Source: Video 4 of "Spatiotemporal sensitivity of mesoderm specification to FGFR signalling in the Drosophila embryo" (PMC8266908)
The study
The authors built a light-activated version of the FGF receptor Heartless (Opto-htl, switched on by 488 nm light) and use it in living Drosophila embryos to test how the strength, place and timing of Heartless signalling affect mesoderm-derived tissues such as the heart and muscles.

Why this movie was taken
It is the control. The embryo carries hand::GFP but no Opto-htl, and is imaged by light-sheet microscope with the 488 nm laser. One panel, green only. hand::GFP is driven by a cardiac and hematopoietic enhancer of hand; the paper says it marks the heart cells and the adjacent visceral mesoderm from stage 13 onwards. Filming runs until stage 16. The frame interval is not stated, and the small printed clock does not appear to give real developmental time. A scale bar is at bottom left, its value hard to read.

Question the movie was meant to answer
In a control embryo, where are the GFP-positive cells, and how do their positions and arrangement change over time, if at all?

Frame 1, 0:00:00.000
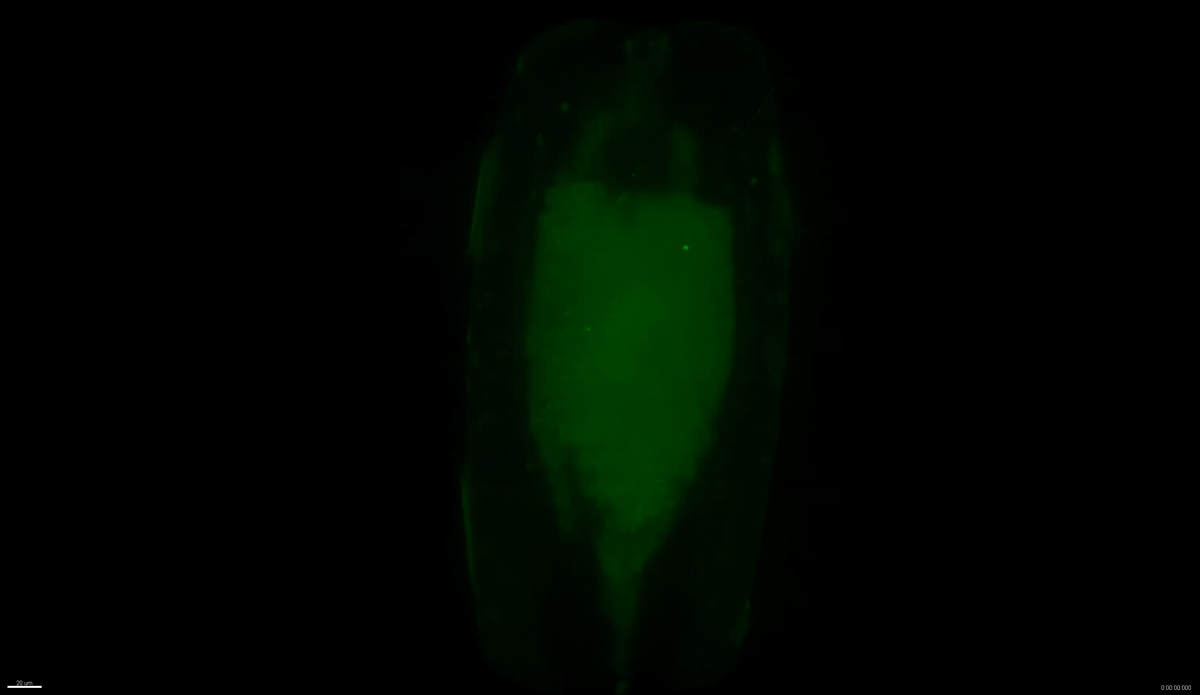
The Drosophila heart, or dorsal vessel, forms from two rows of mesodermal cells that begin far apart on the embryo's flanks. FGF signalling through Heartless first helps the mesoderm spread dorsally under the ectoderm, bringing cells within reach of the ectodermal Dpp that supports cardiac fate. Later, in normal embryos, the rows travel toward the dorsal midline as the epidermis closes over the amnioserosa, and they meet to form a tube. Hand is a transcription factor of cardiac, pericardial and blood-forming cells, so its enhancer driving GFP reports those lineages, with adjacent visceral mesoderm. This embryo has no Opto-htl: it tests whether 488 nm light alone leaves heart formation normal.

At this point the heart cells are not yet distinguishable. The yolk fills the middle of the embryo as a broad, diffuse mass tapering toward one end, probably posterior; its glow is most likely autofluorescence rather than hand::GFP. No paired rows of discrete bright cells flank it. Faint bands near its ends and along the flanks could be early reporter expression or tissue autofluorescence. The embryo therefore probably sits before strong reporter expression, with the wide dorsal yolk suggesting that dorsal closure is still to come. The few bright specks are too isolated to call cardioblasts.

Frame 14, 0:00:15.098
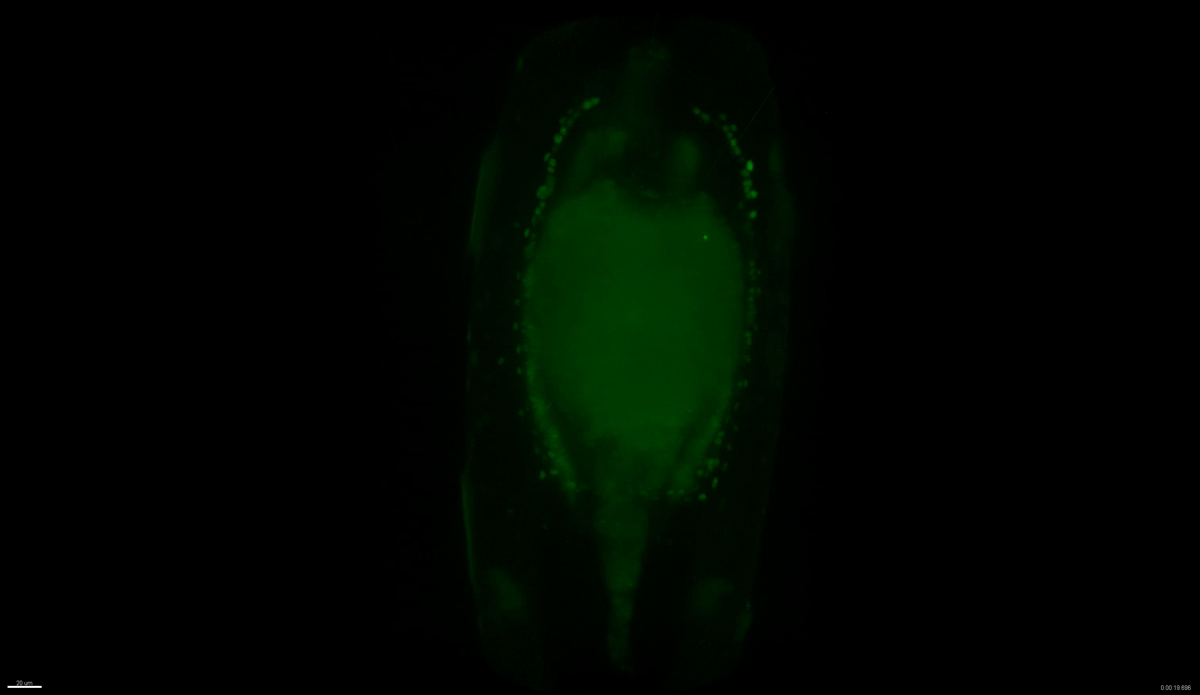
The heart and blood-forming lineages have now switched on the hand enhancer, so the embryo has probably reached about stage 13. GFP builds up in discrete cells on both flanks, clearest first in the presumed anterior rows, then near the posterior end of the yolk, and finally along most of the length between. The cells appear close to where they are now, so this is mainly reporter accumulation in cells already in place, not their arrival from elsewhere. The brightest anterior cells may include lymph gland precursors, but GFP alone cannot separate these from cardioblasts or pericardial cells.

Smoother bands inside the posterior rows, against the yolk, are probably visceral mesoderm. The yolk has rounded and its posterior edge has drawn forward, consistent with the midgut enclosing it. The two rows are matched but still separated by the full yolk width: dorsal convergence has barely begun, except where their anterior tips curve inward.

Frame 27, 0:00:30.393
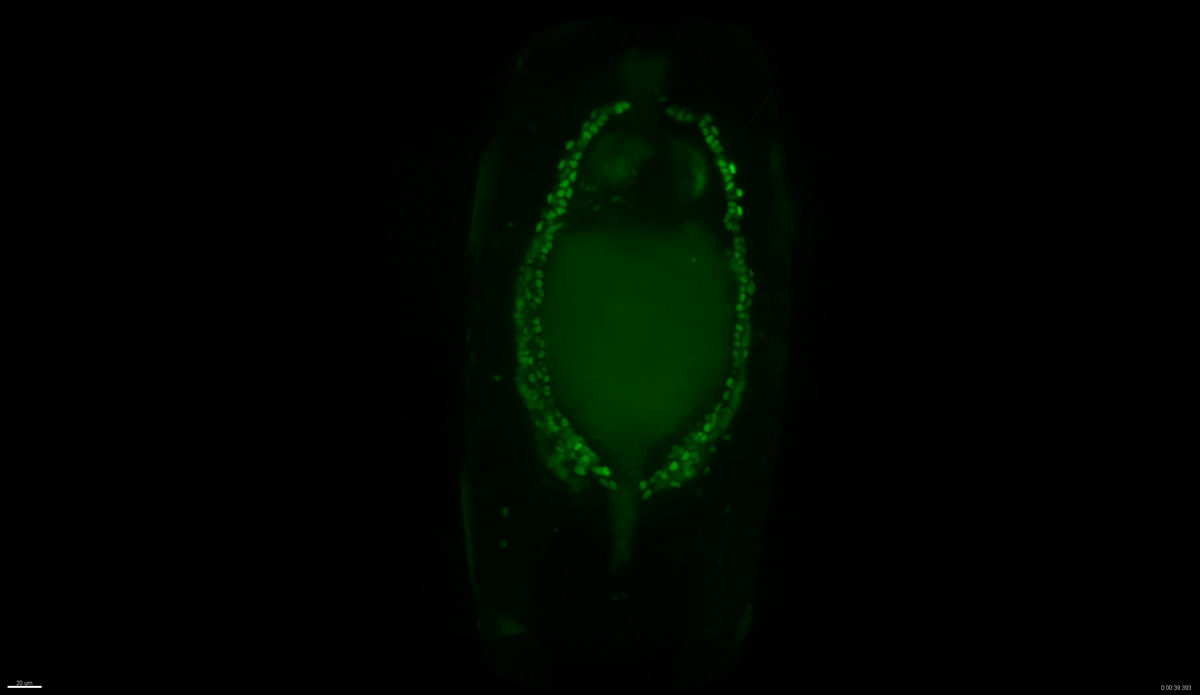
The heart-forming rows have begun converging, and their ends lead. Both the anterior and posterior tips have curved inward, shrinking the gaps between left and right to roughly a third, while the rows in the middle have moved in only slightly. The paired rows therefore now outline a lens. Heart cells and the overlying epidermis normally converge at about the same time, but in other embryos cardioblasts also migrate independently of the epidermal leading edge [PMC11698496]. The epidermis is unlabelled here, so the movie cannot separate active migration from carriage.

Meanwhile hand::GFP keeps rising, turning scattered cells into near-continuous, several-cell-wide bands. Along the wider flank, an orderly inner file borders the yolk, with looser cells outside: probably cardioblasts and pericardial cells, respectively. The greater width on that side may simply reflect a slight roll of the embryo. The posterior bands earlier assigned to visceral mesoderm now partly resolve into discrete cells, so they may have included cardioblasts. The yolk has narrowed and pulled back from the anterior end, consistent with continuing gut enclosure.

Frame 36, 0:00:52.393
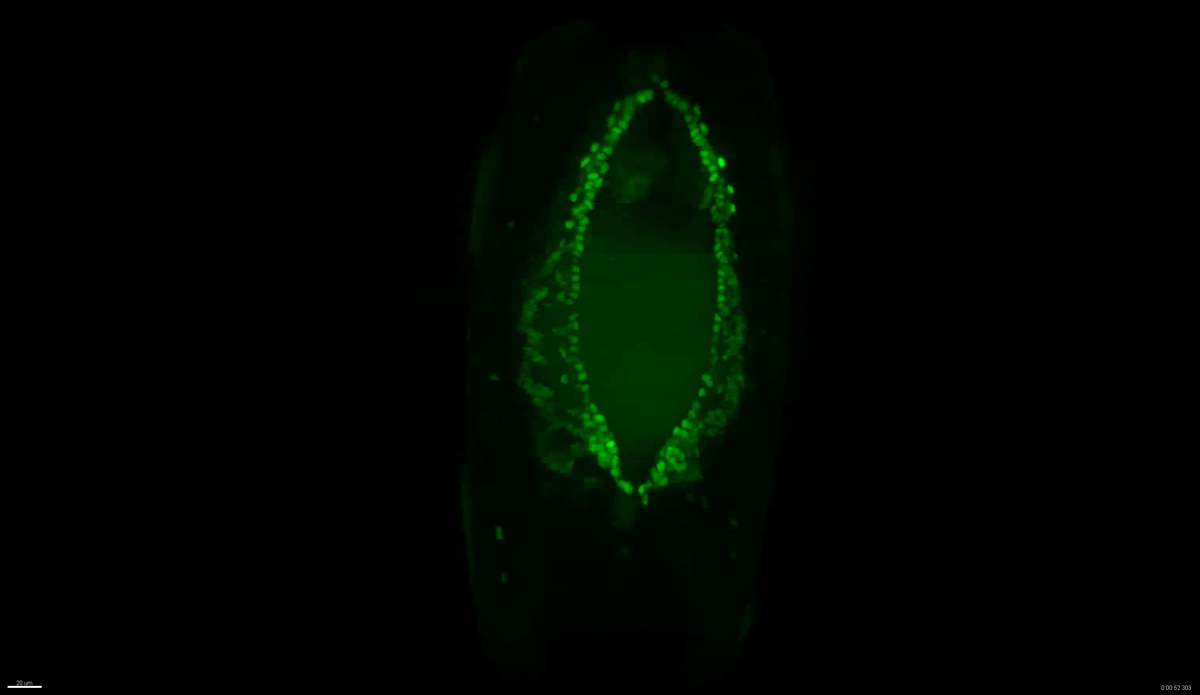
The heart cells are now moving toward the dorsal midline as coherent rows, leaving a second hand::GFP population behind. In the middle of the embryo, the gap between the inner files narrows by a little over a quarter, while the dimmer outer cells hardly move, so a dark space opens between them. The files stay in single-cell order, as expected of cardioblasts held together by adhesion while they migrate beneath the epidermis.

Pericardial cells normally accompany the cardioblasts, so the lagging, ragged outer layer is more likely visceral mesoderm on the gut; this revises my earlier pericardial reading, although some pericardial cells may be mixed in. The thicker clusters that move with the files near both ends are better candidates for pericardial cells, or lymph gland precursors anteriorly.

Left and right tips now nearly touch at both ends, giving the opening a sharp, eye-like outline, so the ends still lead while the middle stays wide open. GFP also brightens in the files, making the two populations easier to separate.

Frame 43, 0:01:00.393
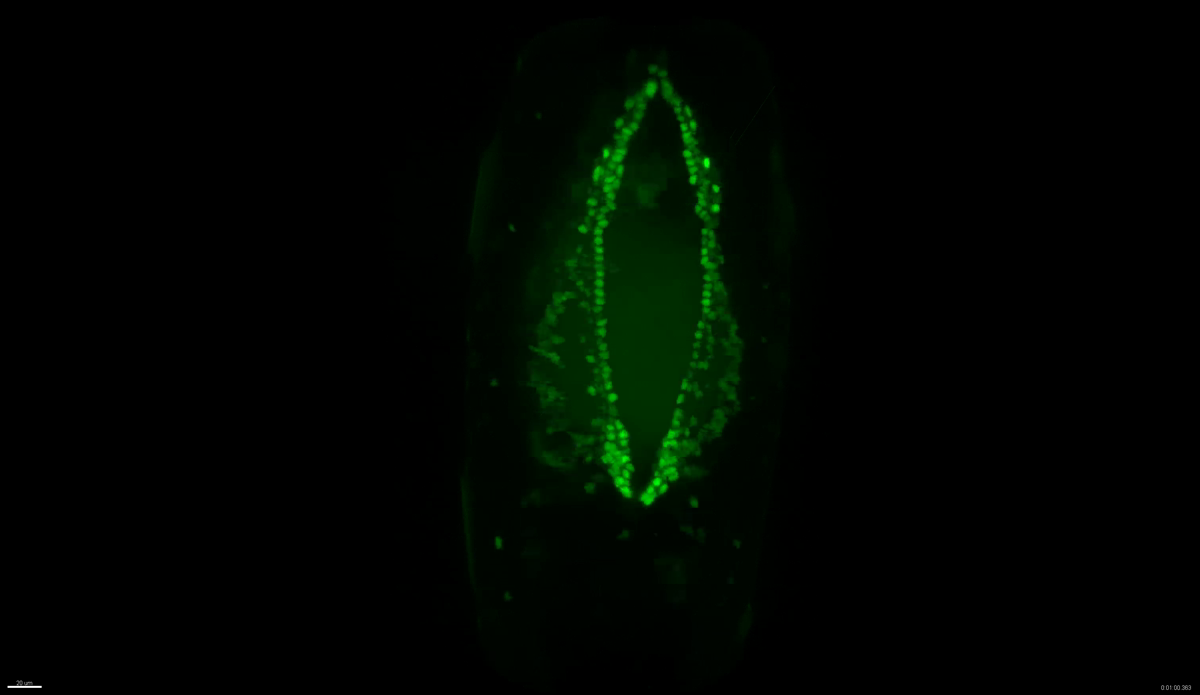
The heart-forming rows keep closing at a steady pace, mainly by moving sideways toward the midline. The gap between the inner files narrows by about another 30% in the middle, yet the opening is no shorter and its ends remain barely apart, so the rows are not visibly sealing inward from the tips during this interval. The probable cardioblasts close small gaps and line up into straighter, more continuous files, probably by tightening contacts with neighbours as they advance. Whether they move by their own activity or are partly carried by the unlabelled epidermis cannot be told here. The thick posterior clusters swing inward too, lying more nearly parallel to the midline.

Some cells just outside the files keep pace with them, making them good pericardial candidates. The probable visceral mesoderm stays near its old position, dimmer and ragged. A faint yolk-like glow now shows between it and the files, so the heart rows are probably sliding over the yolk-filled midgut. Much of the yolk's narrowing, which I had linked to gut enclosure, may therefore be yolk being covered from above.

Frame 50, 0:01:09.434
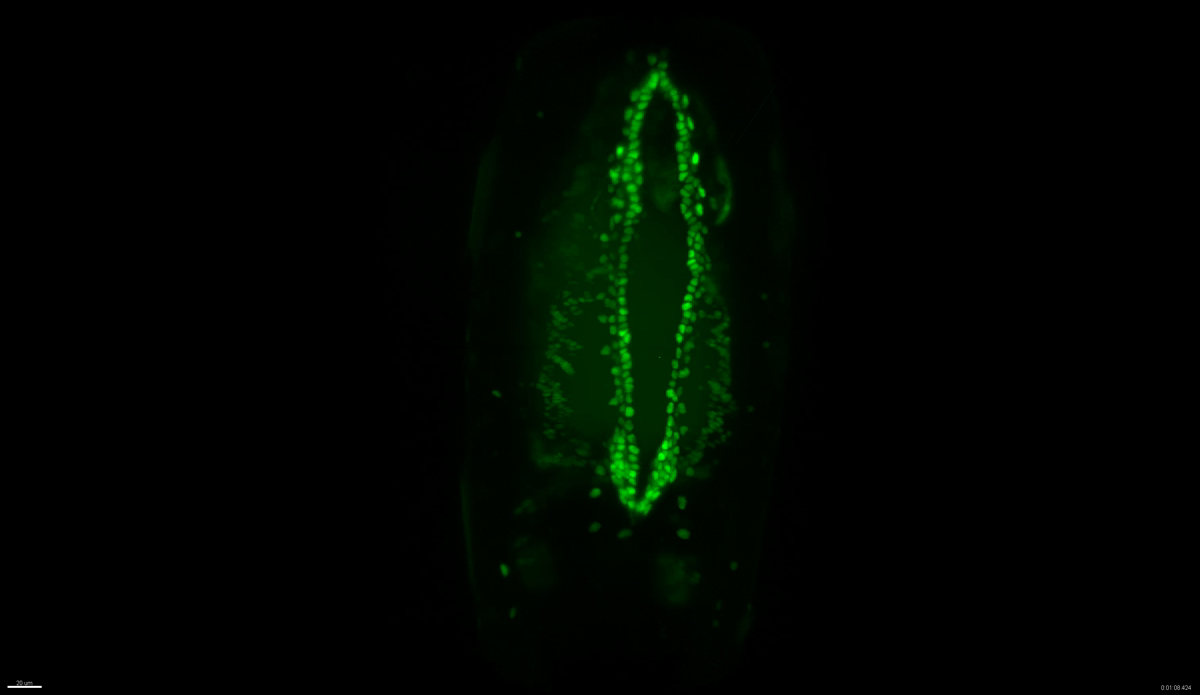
The two heart-forming rows have now made contact at the posterior tip as well as the anterior one, closing the ring around the remaining opening. Between the tips, the gap between the inner files narrows by roughly 40% along most of its length, including the part near the front, where it shrinks by a third to a half. The opening is barely shorter, so sideways convergence still outweighs sealing from the tips. One file moves somewhat farther than the other, by about 1.4 times on average, leaving its partner bowed outward near the middle, perhaps because of a slight roll of the embryo.

The probable cardioblasts keep their order, with no visible breaks in either file. Loosely spaced cells beside them now travel along as a sparse outer row, strengthening their pericardial identity. The probable visceral mesoderm stays behind and resolves into short, slender elements across the yolk-filled midgut, perhaps nuclei of elongating gut muscle. A thin arc now lies beside one anterior row. The same bright rim earlier lay inside the opening, on a lobe at the front of the gut, and the heart row has passed over it. It is therefore probably gut-associated, and its exposure shows the heart sliding over the gut.

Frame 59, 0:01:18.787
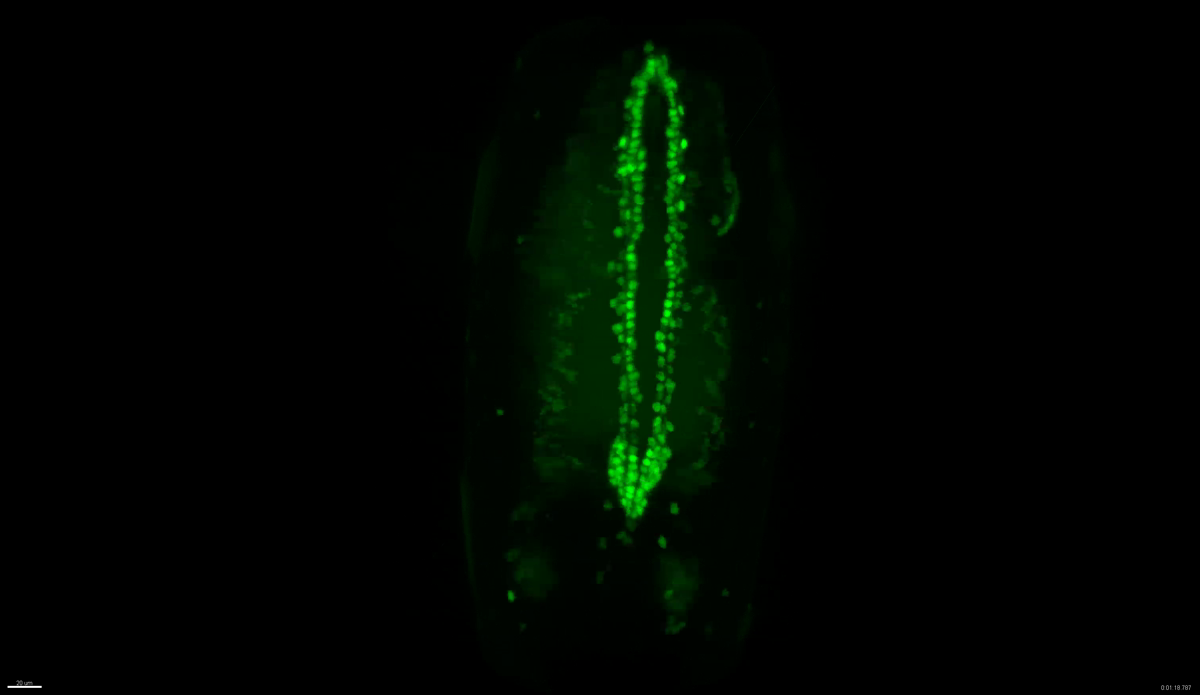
The heart-forming rows are now sealing from the posterior end as well as converging sideways. Behind the middle of the embryo, the posterior clusters have swung together so that their inner files lie side by side for several cell lengths, where before they met only at a point. The anterior end stays open behind its joined tip, so sealing is running ahead posteriorly. Elsewhere the gap shrinks by roughly 40–50% through the middle and by about a quarter to a half near the front, turning the lens into a narrow slit.

The probable cardioblasts keep their files unbroken. The bowed file, which had lagged, now moves two to three times as far as its partner and straightens. The two sides therefore take turns in leading, which could be a slight roll of the embryo or independent advance of the two rows. Putative pericardial cells keep pace as a beaded outer row. The files are close but still apart over most of their length, so a closed tube has not yet formed.

The anterior arc stays behind as the nearby row moves away, so it is probably not part of the heart. The probable visceral mesoderm also stays behind; its faint cells blur here, but that is mostly image compression and does not show reporter loss.

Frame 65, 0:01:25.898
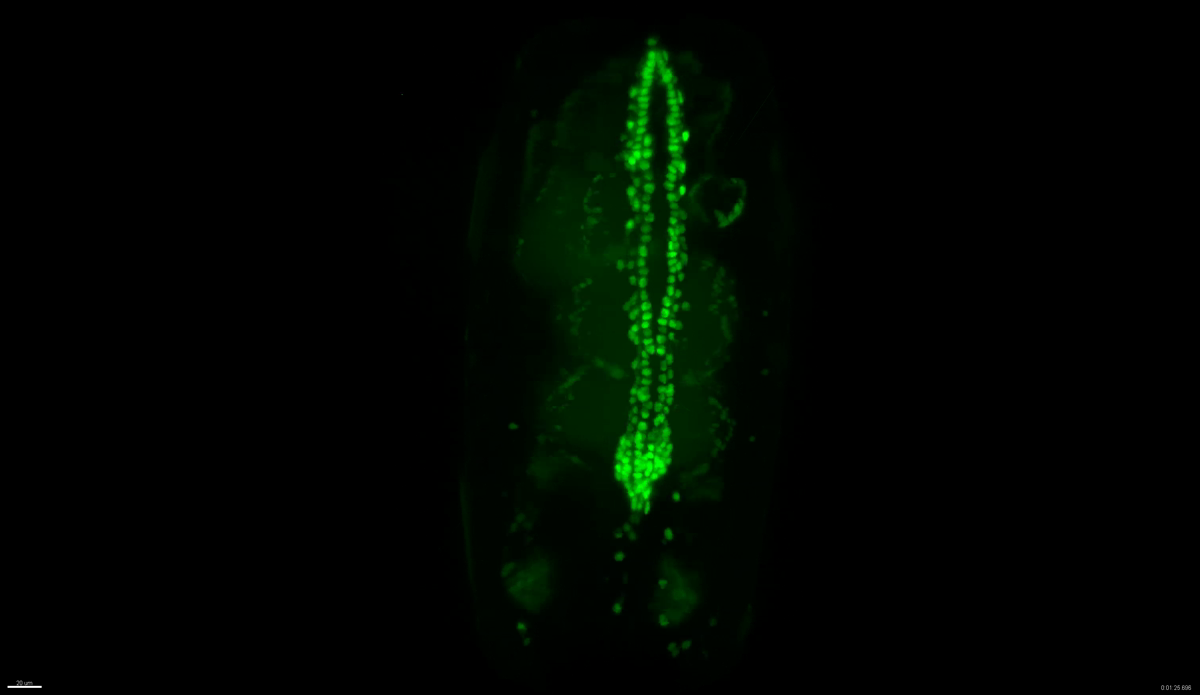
The heart-forming rows now meet about halfway along the embryo, well ahead of the posterior clusters, so the opening is confined to the anterior half. Behind this new contact the files run parallel with a thin dark gap, so closure is not a strict zipper from the tip. The gap may be unlabelled cell surface between bright cell bodies or a forming lumen; GFP cannot tell. Anterior files close only modestly. The posterior clusters merge into a compact bulb, the region that becomes the wider heart proper.

Below, the yolk-filled midgut is pinching into lobes. Clefts appear on both flanks, and hand::GFP-positive elements line them, strongly supporting visceral muscle. In other embryos, calcium-triggered contraction of this muscle folds the midgut from stage 15 [PMC9275821], and it probably drives the constriction here. The anterior arc curls into a loop, perhaps folding foregut–midgut muscle. Heart closure and gut shaping together suggest roughly stage 15–16.

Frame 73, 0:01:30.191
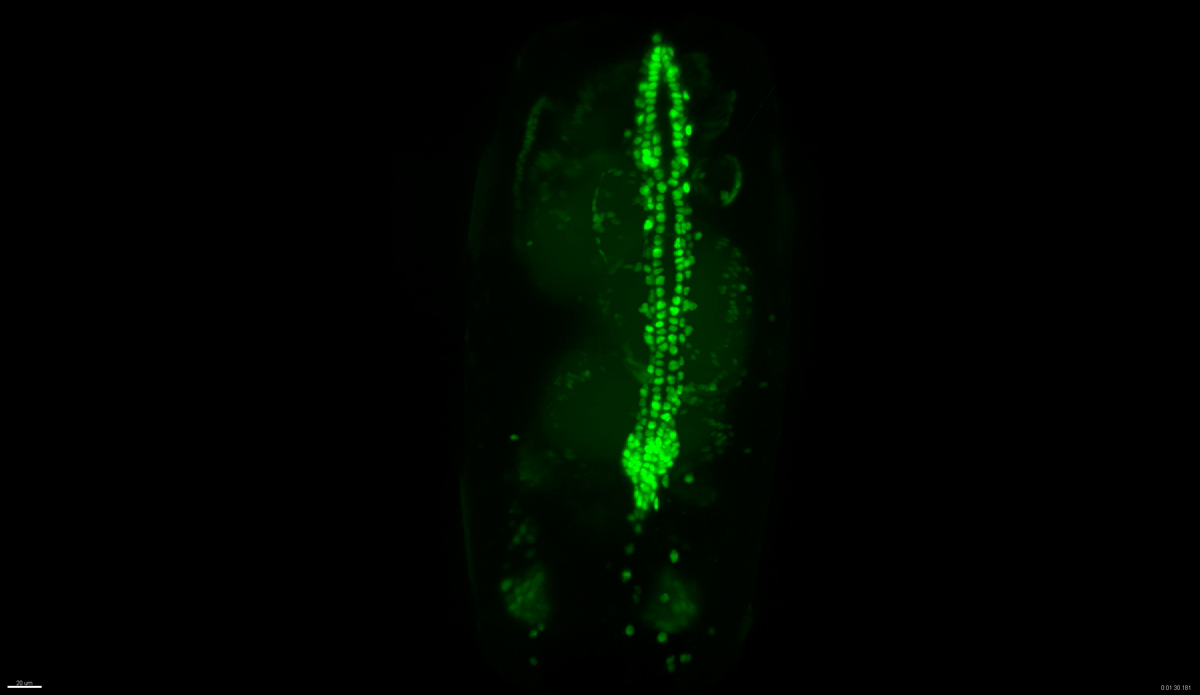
The heart-forming rows now run side by side along nearly the whole embryo, leaving a clear opening only near the front. The gap just ahead of the earlier contact narrows by roughly 40%, and opposite cardioblasts there face each other across a thin dark line. In other embryos, filopodia and selective adhesion match such partners; this movie resolves only the nuclei or cell bodies, not those contacts or a lumen. Likely pericardial cells stay alongside, and thick anterior clusters beside the rear of the remaining opening could be lymph gland precursors.

The midgut shifts quickly at first and then more slowly, without stopping: its lobes change from nearly symmetrical to staggered, bulging alternately left and right, and the cleft opposite the middle bulge keeps deepening. Gut-muscle contraction and looping probably cause this. The whole heart shifts toward the side of the middle bulge, its middle about twice as far as its posterior bulb, so it bows slightly, perhaps pushed by the gut or tilted by an embryo roll. The anterior loop thins to a crescent, weakening my folding interpretation.

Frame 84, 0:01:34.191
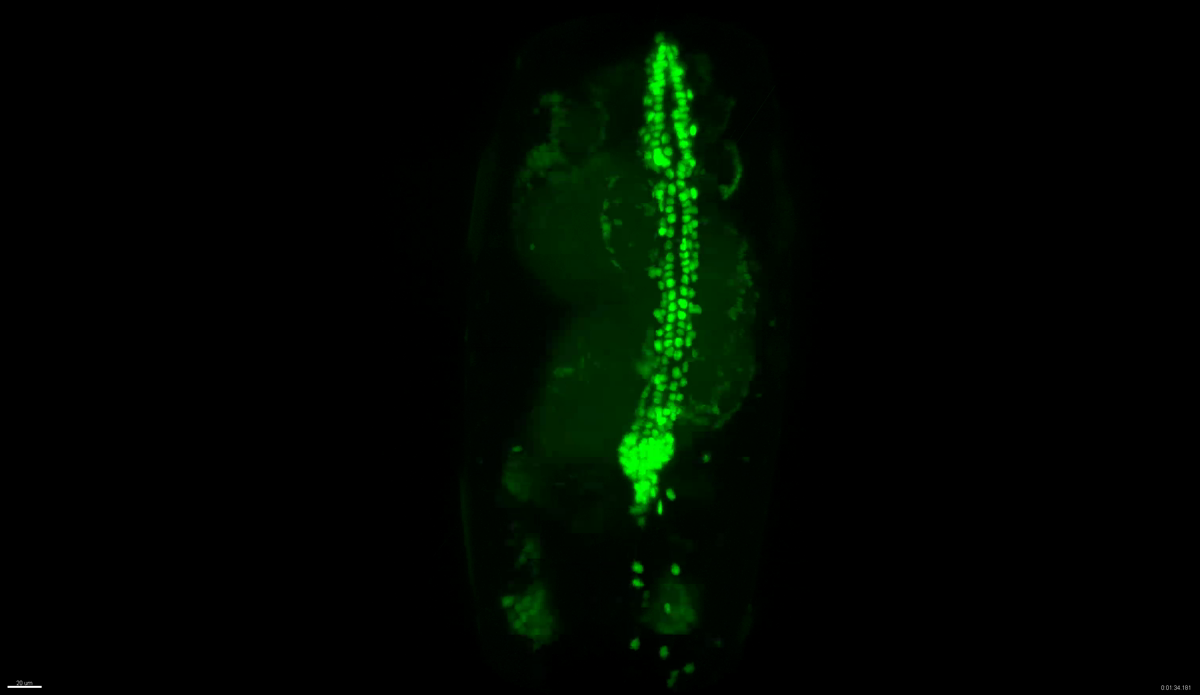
The heart is now finishing alignment while the gut reshapes beneath it. The two cardioblast files close up modestly, mostly in the front half, and behind this they stay tightly paired along a thin dark midline. A narrow anterior opening persists, so alignment is still incomplete there. The pericardial candidates keep their places beside the files, and the posterior bulb keeps its size.

The vessel also bends more: its front and middle shift toward the bulging midgut lobe while the posterior bulb moves slightly the other way. These opposite shifts weaken my idea of a simple embryo roll and favour bending by gut movement, although the movie cannot show force. That lobe extends backward, and hand::GFP-positive probable visceral muscle now outlines its rear edge. On the other flank, the posterior lobe broadens, and at the end of the interval its front edge begins pushing into the cleft ahead of it. Near the front of the midgut, the upper part of a long, thin GFP-positive band bends inward beside a small, round, pale lobe, while a diffuse patch beside its lower part brightens. This is probably gut muscle being shaped with a new front compartment.

